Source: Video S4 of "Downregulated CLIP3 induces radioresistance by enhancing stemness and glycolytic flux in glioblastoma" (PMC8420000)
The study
The authors use human glioblastoma cell lines (U87MG, T98G), patient-derived glioblastoma stem-like cells and mouse xenografts to ask how ionizing radiation and the proteins Spy1 and CLIP3 relate to stemness and glucose metabolism, including the glucose transporter GLUT3.

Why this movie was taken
It is one of six live-cell movies of GLUT3, three per cell line (no treatment named, irradiation, CLIP3 knockdown by siRNA). The caption of this one names only T98G, so it is taken to be the untreated control. The cells stably express GFP-tagged GLUT3; the single grey channel is taken to be GLUT3-GFP, brighter where there is more of it. Imaged by confocal microscopy (LSM 800) at 37 °C in a glass-bottom dish. One panel, 99 frames; no clock or scale bar is seen in the first and last frames, and the frame interval is not stated in the text available.

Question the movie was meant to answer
Where is GLUT3-GFP in T98G cells without treatment, and does its position change over time?

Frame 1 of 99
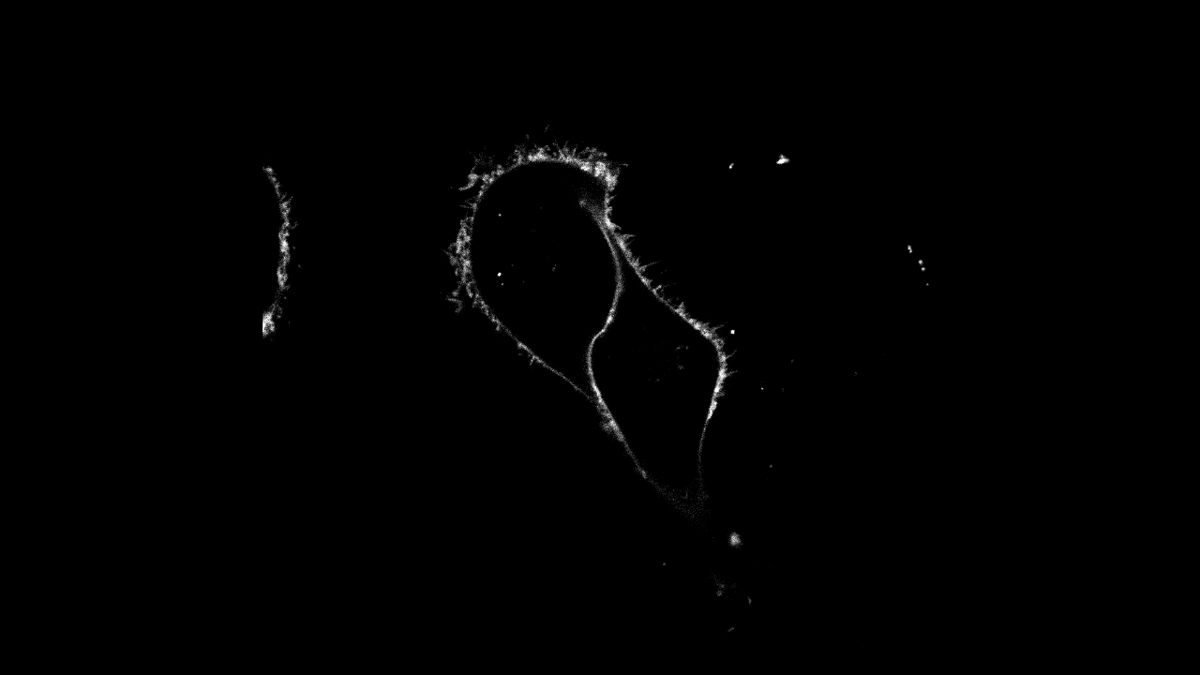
These T98G glioblastoma cells stably express GFP-tagged GLUT3, a twelve-helix transporter that lets glucose move down its gradient across the plasma membrane. Its high glucose affinity suits neurons, and gliomas, to scarce glucose. It can supply the cell only while at the surface, so uptake depends on the balance between delivery from internal vesicles, endocytosis and recycling. The movie asks where that balance sits in cells with, apparently, no treatment, as the reference for irradiation and CLIP3 knockdown.

At the start, GLUT3 is overwhelmingly at the surface: it outlines two touching cells and the edge of a third, while the cytoplasm and nuclei are almost empty of signal. Free margins carry the transporter on fine, hair-like protrusions, probably actin-based microvilli, filopodia or retraction fibres; folded membrane packs more bilayer into each pixel, so the brighter fringe need not mean denser GLUT3. Where the two cells meet, their membranes lie flat together in a smooth line that probably contains both surfaces. A few puncta inside each cell could be endosomes, lysosomes or secretory carriers. A nearly empty interior suggests a small internal pool, though dim vesicles may fall below this display's threshold, and one frame cannot show how fast GLUT3 cycles.

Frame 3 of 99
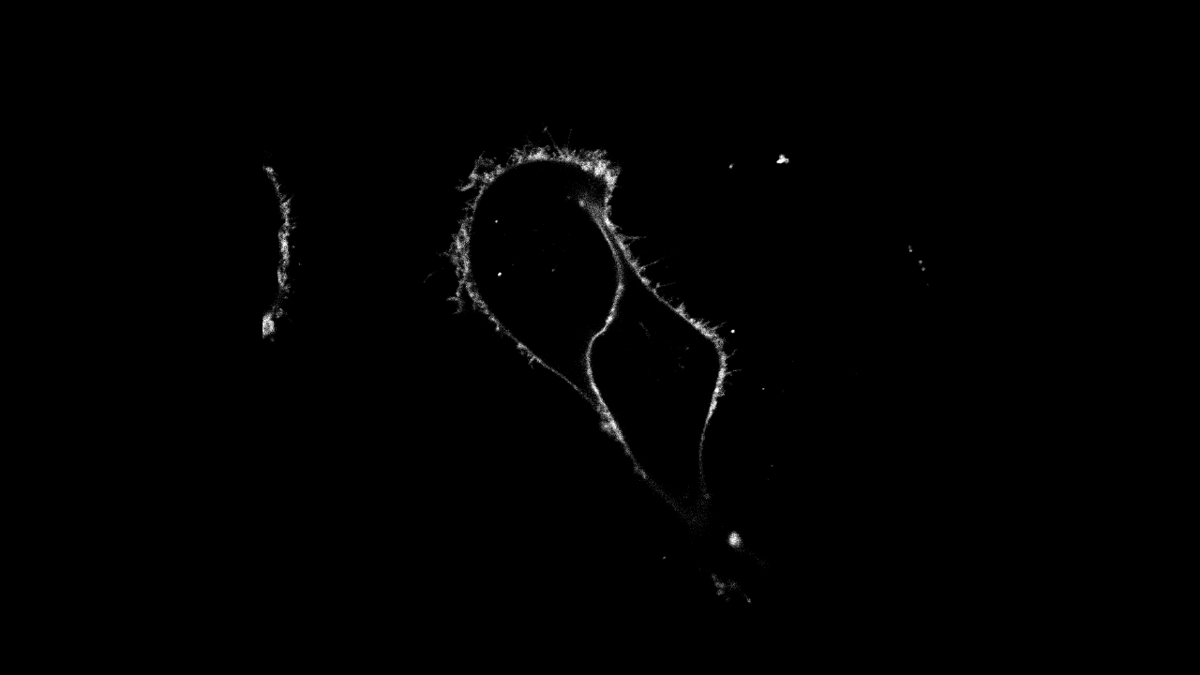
GLUT3 stays where it was, on the plasma membrane, while the structures carrying it keep moving. Both cells keep their outlines and their smooth shared contact, so any exchange between surface and interior is too balanced, small or slow to shift the distribution over this interval.

The free surface is livelier: along the second cell's margin beside the junction, fine protrusions look longer, and a faint filament now reaches out from the first cell's opposite side. Actin polymerization could be extending them, but flexible protrusions tilting into the thin optical section would look the same. Either way, GLUT3 is riding on remodelling membrane.

Inside the first cell, one punctum shifts a short distance and then nearly stops, while its brighter neighbour stays put. That would suit vesicles switching between motor-driven steps and tethering, though one step cannot exclude diffusion. A dim companion disappears and a faint streak appears in the second cell, perhaps a tubular carrier; both may simply have crossed the focal plane, so neither demonstrates fusion or endocytosis.

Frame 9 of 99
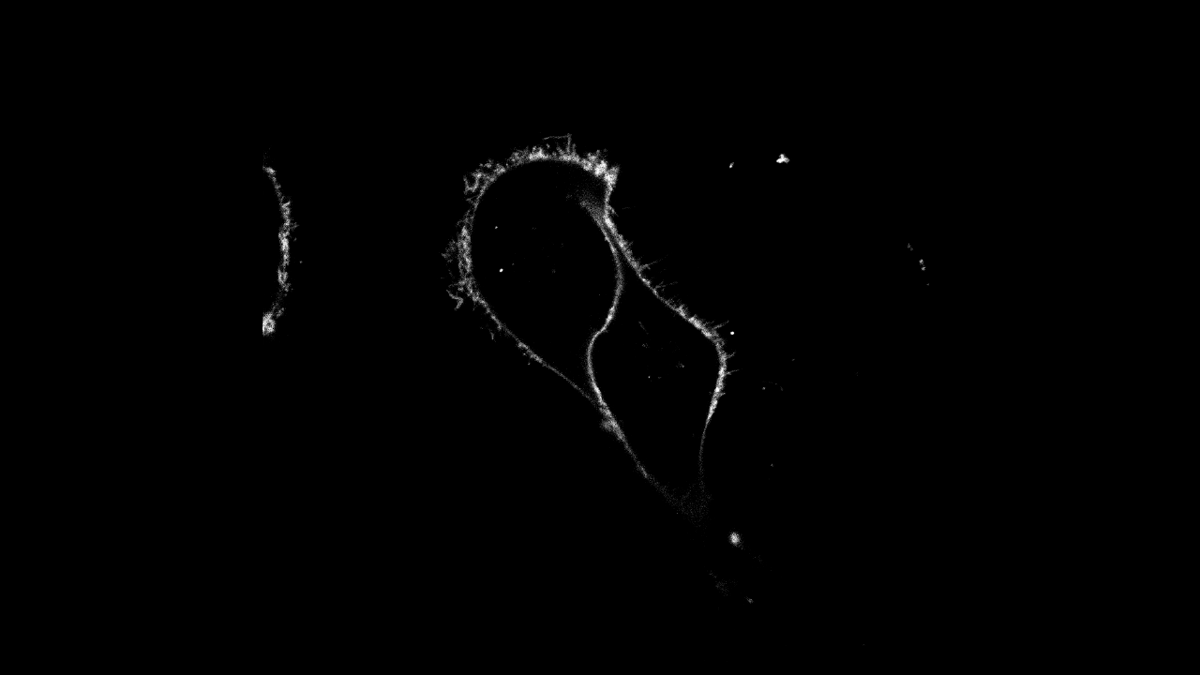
GLUT3 remains held at the plasma membrane: both cells keep their bright outlines and shared contact, with no visible build-up inside. This supports a stable surface pool but still cannot separate slow trafficking from rapid, balanced recycling.

The cells keep remodelling the membrane that carries the transporter. The long protrusions beside the junction become less conspicuous and the first cell's faint side filament is no longer seen, while a long, bent filament now stands over its rounded end. Actin turnover probably drives some of this, though bending out of the optical section also fits. GLUT3-bearing membrane beyond the second cell's tapered end fades too, through retraction or a focus change.

The first cell's two bright puncta stay almost in place, the brighter making only a slight late shift, which suits tethered or crowded endosomes or lysosomes. The second cell's faint streak persists, making a slow or anchored tubule likelier than a passing carrier. A new punctum appears nearby late on, but its origin is unseen.

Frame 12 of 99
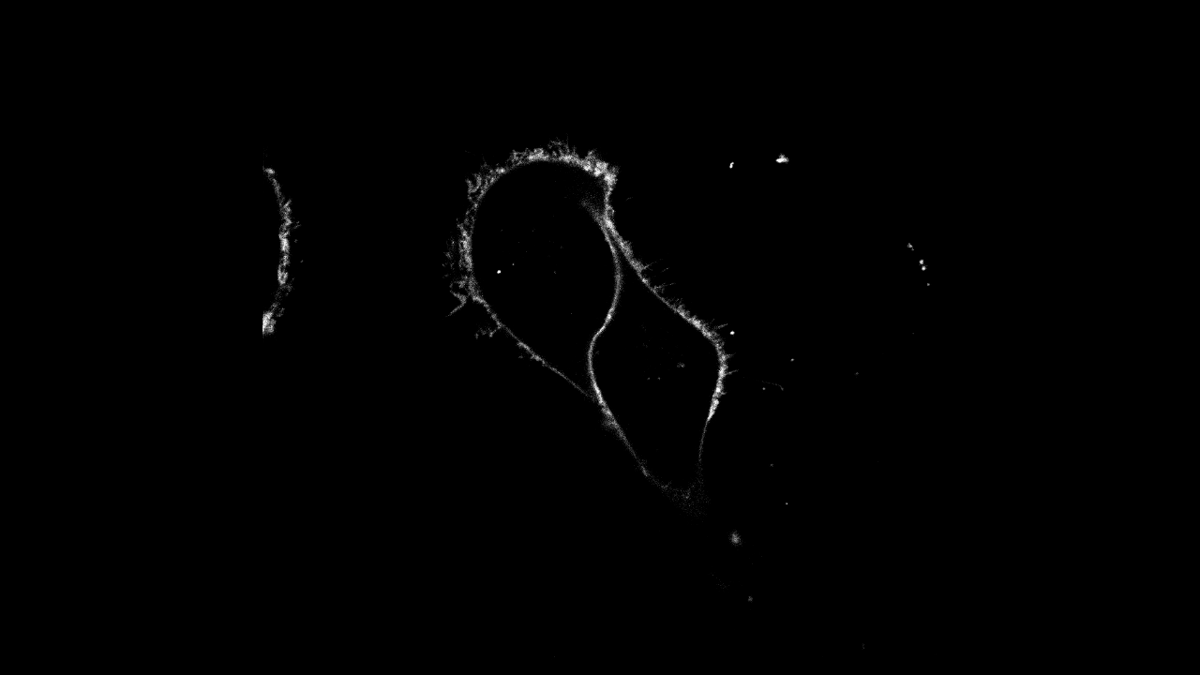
GLUT3 stays concentrated at the surface, with unchanged outlines and shared contact, while the cells keep reshaping the free membrane that carries it. On the first cell's lower flank, a short, faint protrusion gives way within one frame to a branched tuft that then persists, and a curled filament just above it straightens outward. The long filament over the rounded end is no longer seen. Such abrupt changes suit flexible protrusions swinging into or out of the optical section at least as well as actin-driven growth and retraction.

Inside the first cell, the upper punctum disappears in a single frame while the brighter one only jitters nearby. The lost carrier was well away from the visible cell edge, so departure from the focal plane is likelier than fusion there. It was therefore not lastingly held in view, as the last note's tethering idea might imply. In the second cell, two small puncta keep their spacing, suggesting confinement, while the streak fades, weakening the case for an anchored tubule.

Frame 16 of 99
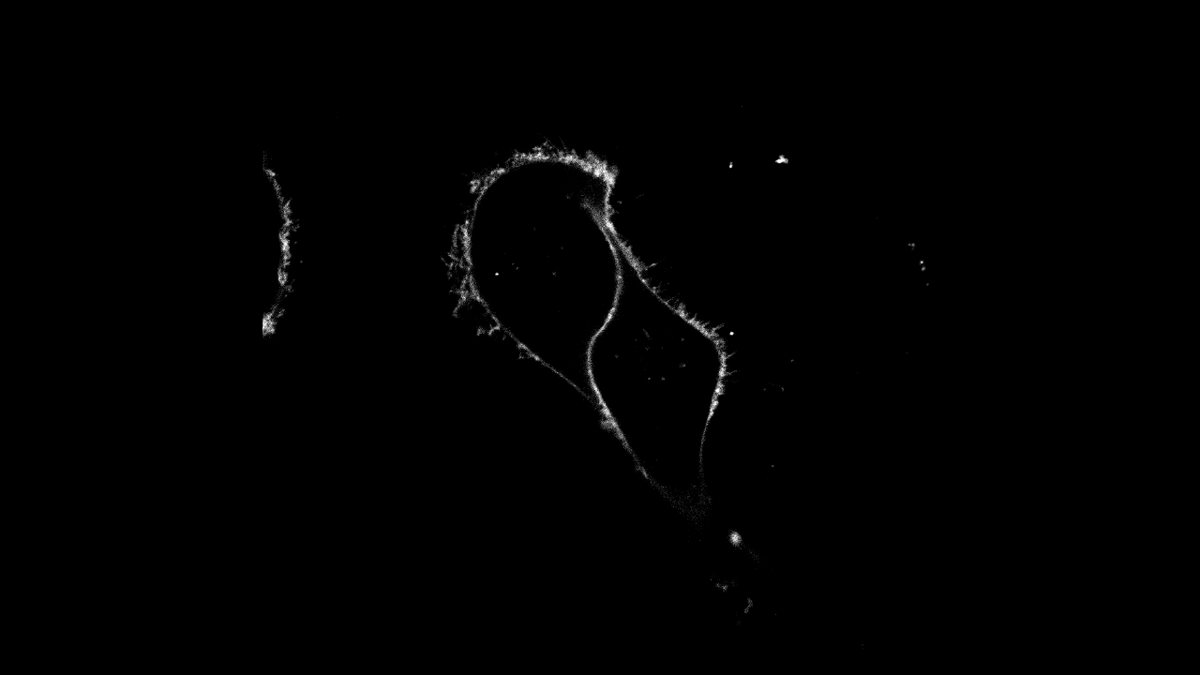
GLUT3 still sits mainly at the plasma membrane, but slightly more of the second cell's internal pool comes into view. Several dim puncta appear around its centre and a thin streak is clear again near where one had faded, so that fading was weak evidence against an anchored tubule. The two lower puncta keep their spacing, as confined endosomes would. In the first cell, the bright punctum barely moves, while a dim neighbour becomes a close pair, through separation or a second vesicle entering the section.

This need not be internalization: the surface outline shows no matching loss, and membrane fragments beyond the second cell's tapered end brighten while some spots outside the cells dim, suggesting a small focus shift.

On the first cell's outer flank, the compact fringe opens into loops and filaments standing off the cell body. Its protrusions are probably bending and remodelling on actin cores, carrying GLUT3 with them, while the shared contact stays smooth and still.

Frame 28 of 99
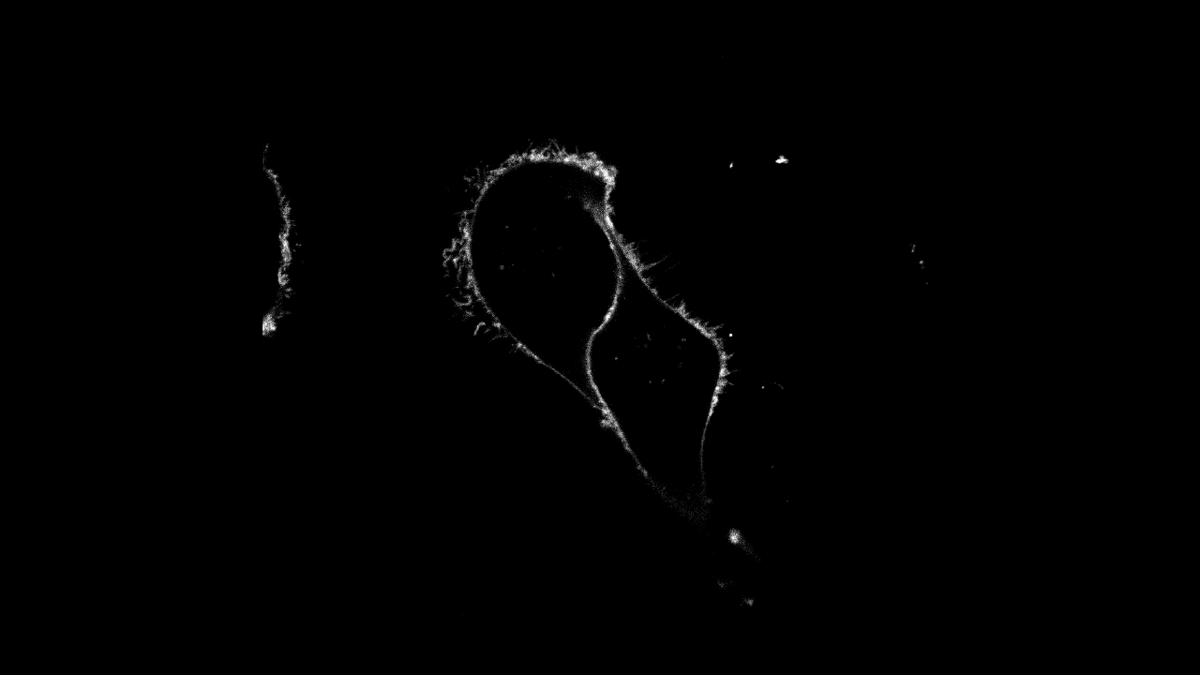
GLUT3 remains a stable surface pool, with unchanged outlines and a nearly unchanged shared contact, while the free membrane carrying it is continually reshaped. On the first cell's outer flank, filaments spread outward and then curl back into tight loops; one on the lower flank bends into a hook. Because continuous strands change curvature, bending accounts for part of this remodelling, with actin turnover or surrounding fluid as possible drivers. On the second cell's margin beside the junction, long straight protrusions stand out again, so their earlier fading was reversible: either renewed growth or a swing back into the section.

The first cell's bright punctum makes a small step inward, then flickers: it dims, recovers for one frame and dims again. A carrier moving in and out of the thin section explains this recovery better than fusion, which should not reverse. A faint punctum also comes into view near where the upper one was lost. In the second cell, the two lower puncta keep roughly their spacing, strengthening the case for confinement, and a punctum faintly visible nearer the shared contact early on fades and then returns brighter at the same spot. None of this amounts to net internalization.

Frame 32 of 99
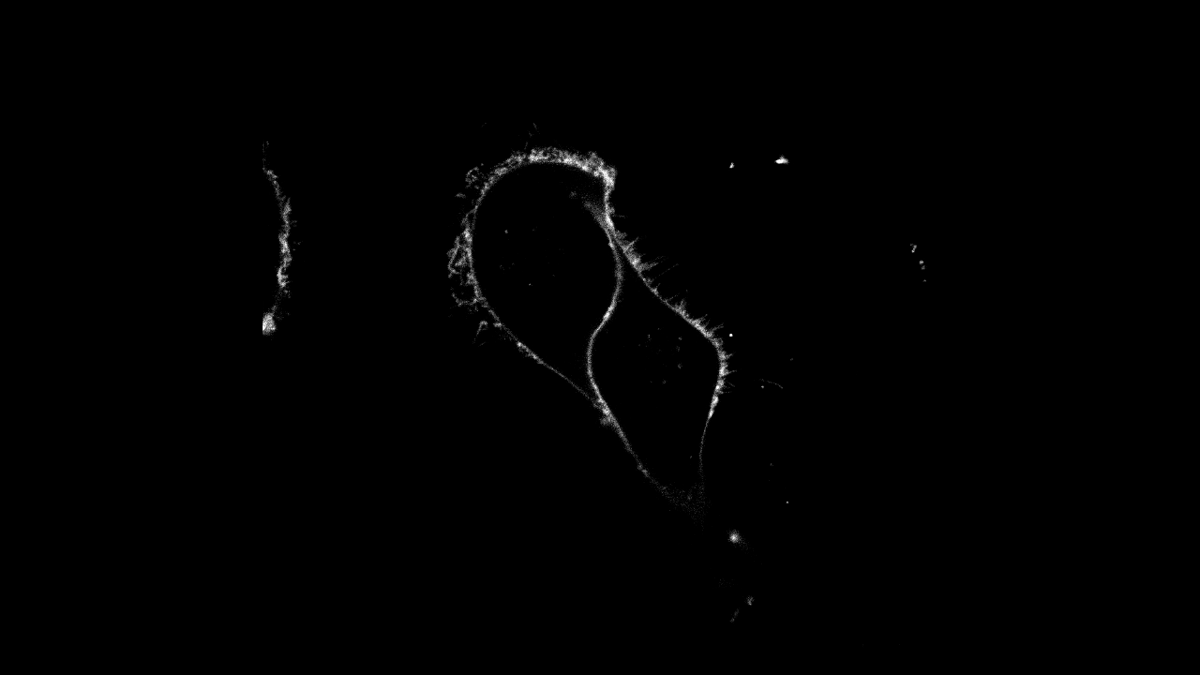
GLUT3 remains concentrated at the plasma membrane, and the main new evidence concerns the sparse internal carriers. The first cell's dimmed punctum flashes bright again in the same place for one frame, then fades until it is no longer clear. That return makes fusion an unlikely cause of the earlier dimming; a carrier bobbing through the thin optical section fits better. The upper punctum brightens with a slight shift, and another appears deeper in the cell, its origin unseen.

In the second cell, the punctum near the shared contact vanishes between frames, so it was only briefly in view. One of the paired lower puncta is lost by the end while its partner stays, so they need not share one confining structure.

On the first cell's outer flank, looping filaments fold into a compact mesh closer to the cell body, and the hook opens into a narrow V. The flexible protrusions are still bending, carrying GLUT3 without net internalization.

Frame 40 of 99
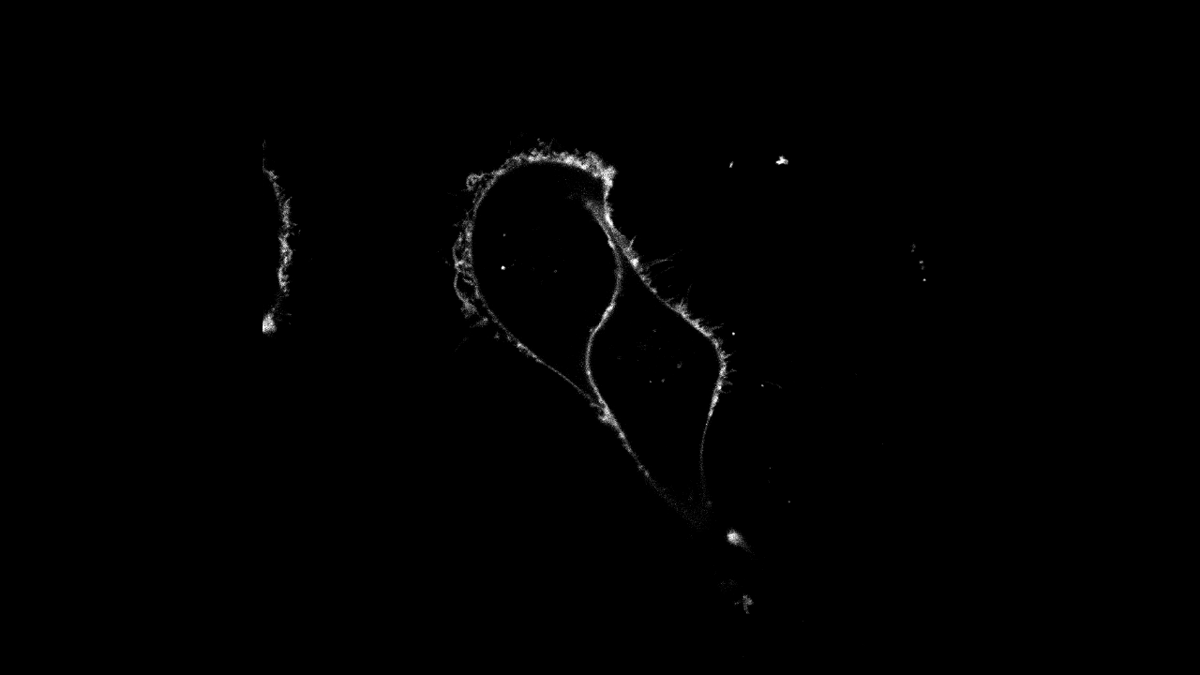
GLUT3 stays at the plasma membrane, and the carriers inside again look more persistent than their visibility suggests. In the first cell a bright punctum, probably the one lost earlier, returns, dims and then brightens again almost in place, staying clear to the end. Repeated recovery at one spot favours a confined endosome or lysosome bobbing through the thin optical section over fusion or repeated new delivery. The deeper punctum behaves differently: it creeps in small steps in one direction, away from the outer flank, before fading from view, which would suit motor-driven transport though so few steps cannot exclude diffusion. A dim punctum late on sits where a steady one had been seen before, so it is more likely that one returning.

In the second cell the missing lower punctum reappears beside its partner and the pair keeps its spacing, so its brief loss was poor evidence against shared confinement.

On the first cell's outer flank the compact mesh loosens into a long strand arching alongside the cell body, while the V below folds down and fades from view. The shared contact is also less uniform: a short stretch near its bend now carries about twice the signal of the membrane on either side, perhaps because the two surfaces fold or overlap there. Surface GLUT3 is thus redistributed locally, without visible net internalization.

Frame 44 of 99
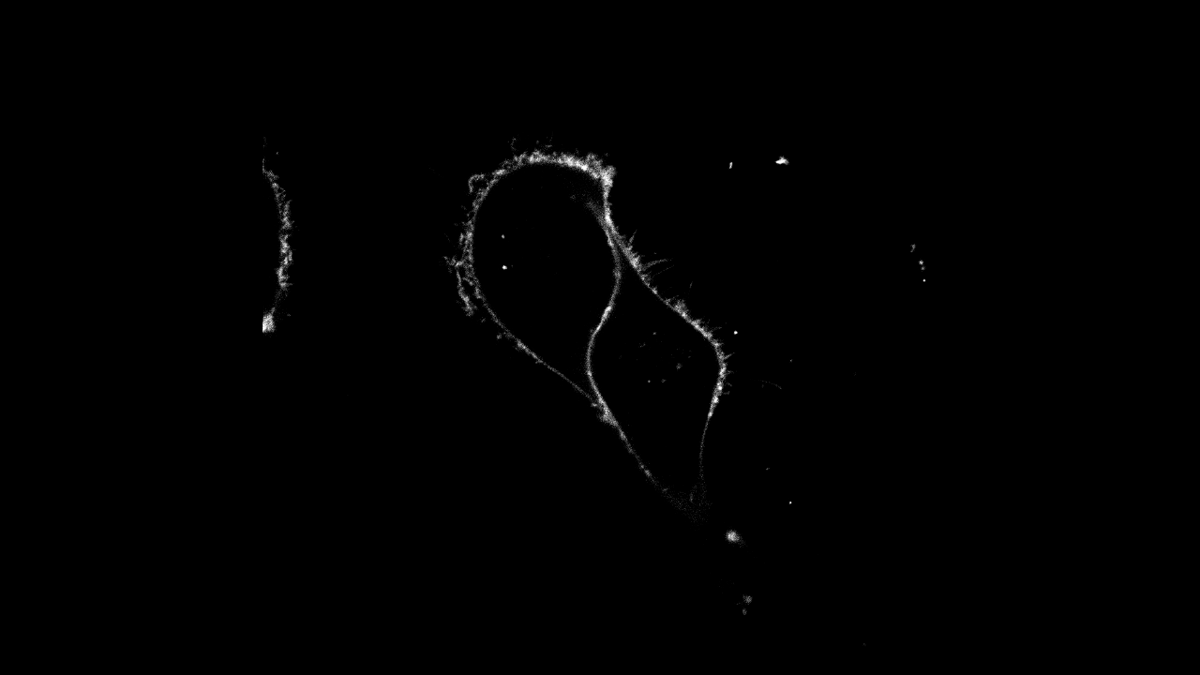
GLUT3 remains a surface pool, and the small changes here fit membrane bending and slight focus shifts better than trafficking. On the first cell's outer flank, the strand that arched alongside the body gathers into a branched tuft, below which a frayed length hangs with its lower end apparently free. Its earlier loop may have opened, or its attachment may have left the section. The membrane stays well populated with GLUT3, so this rearranges the transporter without evident uptake or shedding.

Near the top of the shared contact, a hazy patch dims. It is probably membrane cut at a slant, and a fragment beyond the second cell's tapered end weakens too, so a focus change is likelier than GLUT3 loss.

The first cell's bright punctum holds its place while the upper one brightens, and the faint deeper one is lost at the end. The second cell's lower pair stays close together, one partner dimming, again consistent with confined endosomes or lysosomes.

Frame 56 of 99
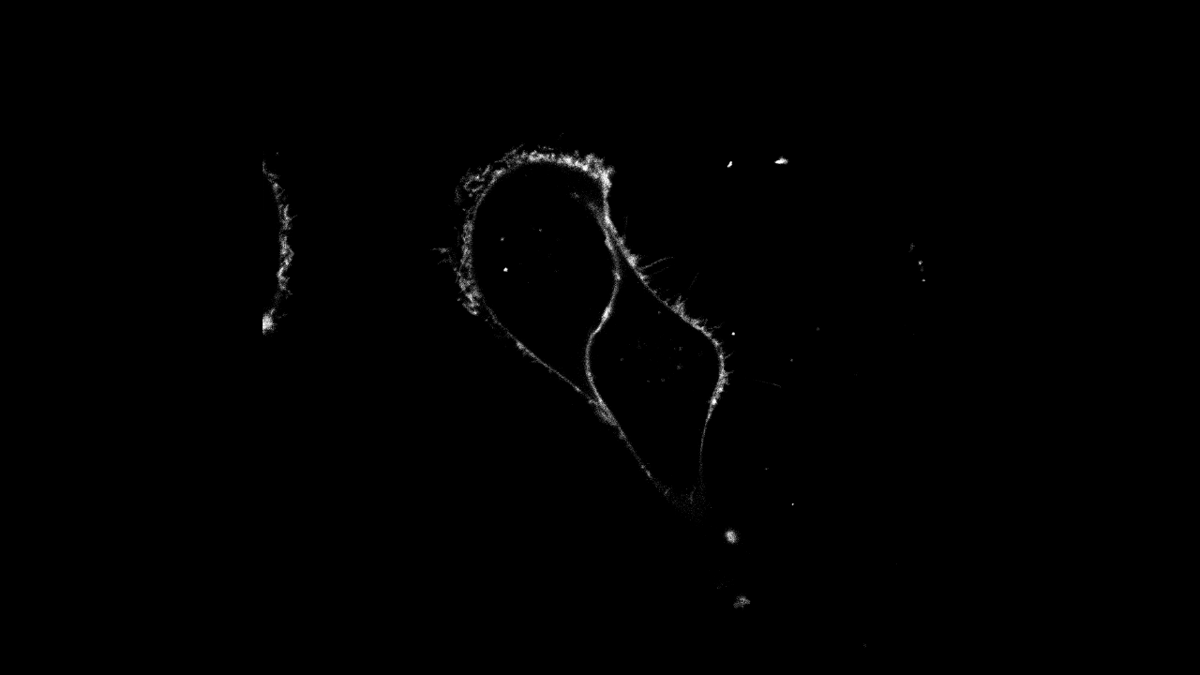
GLUT3 stays in its surface pool while the first cell reshapes one flank again. The frayed length that hung off the outer flank draws back into a dense fringe against the body. Higher up, toward the rounded end, small loops spread further from the surface. Beneath the fringe, fine branches appear and are gone within a few frames. The mix of folding in and fanning out side by side suits local bending and actin turnover rather than the whole margin advancing or retracting; it shifts where GLUT3-bearing membrane lies without clear loss from the surface.

In the first cell, the two established puncta stay in view and jitter over short distances, as confined endosomes or lysosomes would. A dimmer punctum appears deeper inside and weakens, and an even fainter one is only briefly distinct. The second cell's lower pair dims but keeps its spacing, while a punctum near the shared contact brightens and then fades. Focus drift or carriers crossing the section could explain these; no arrival from, or fusion with, the surface is seen.

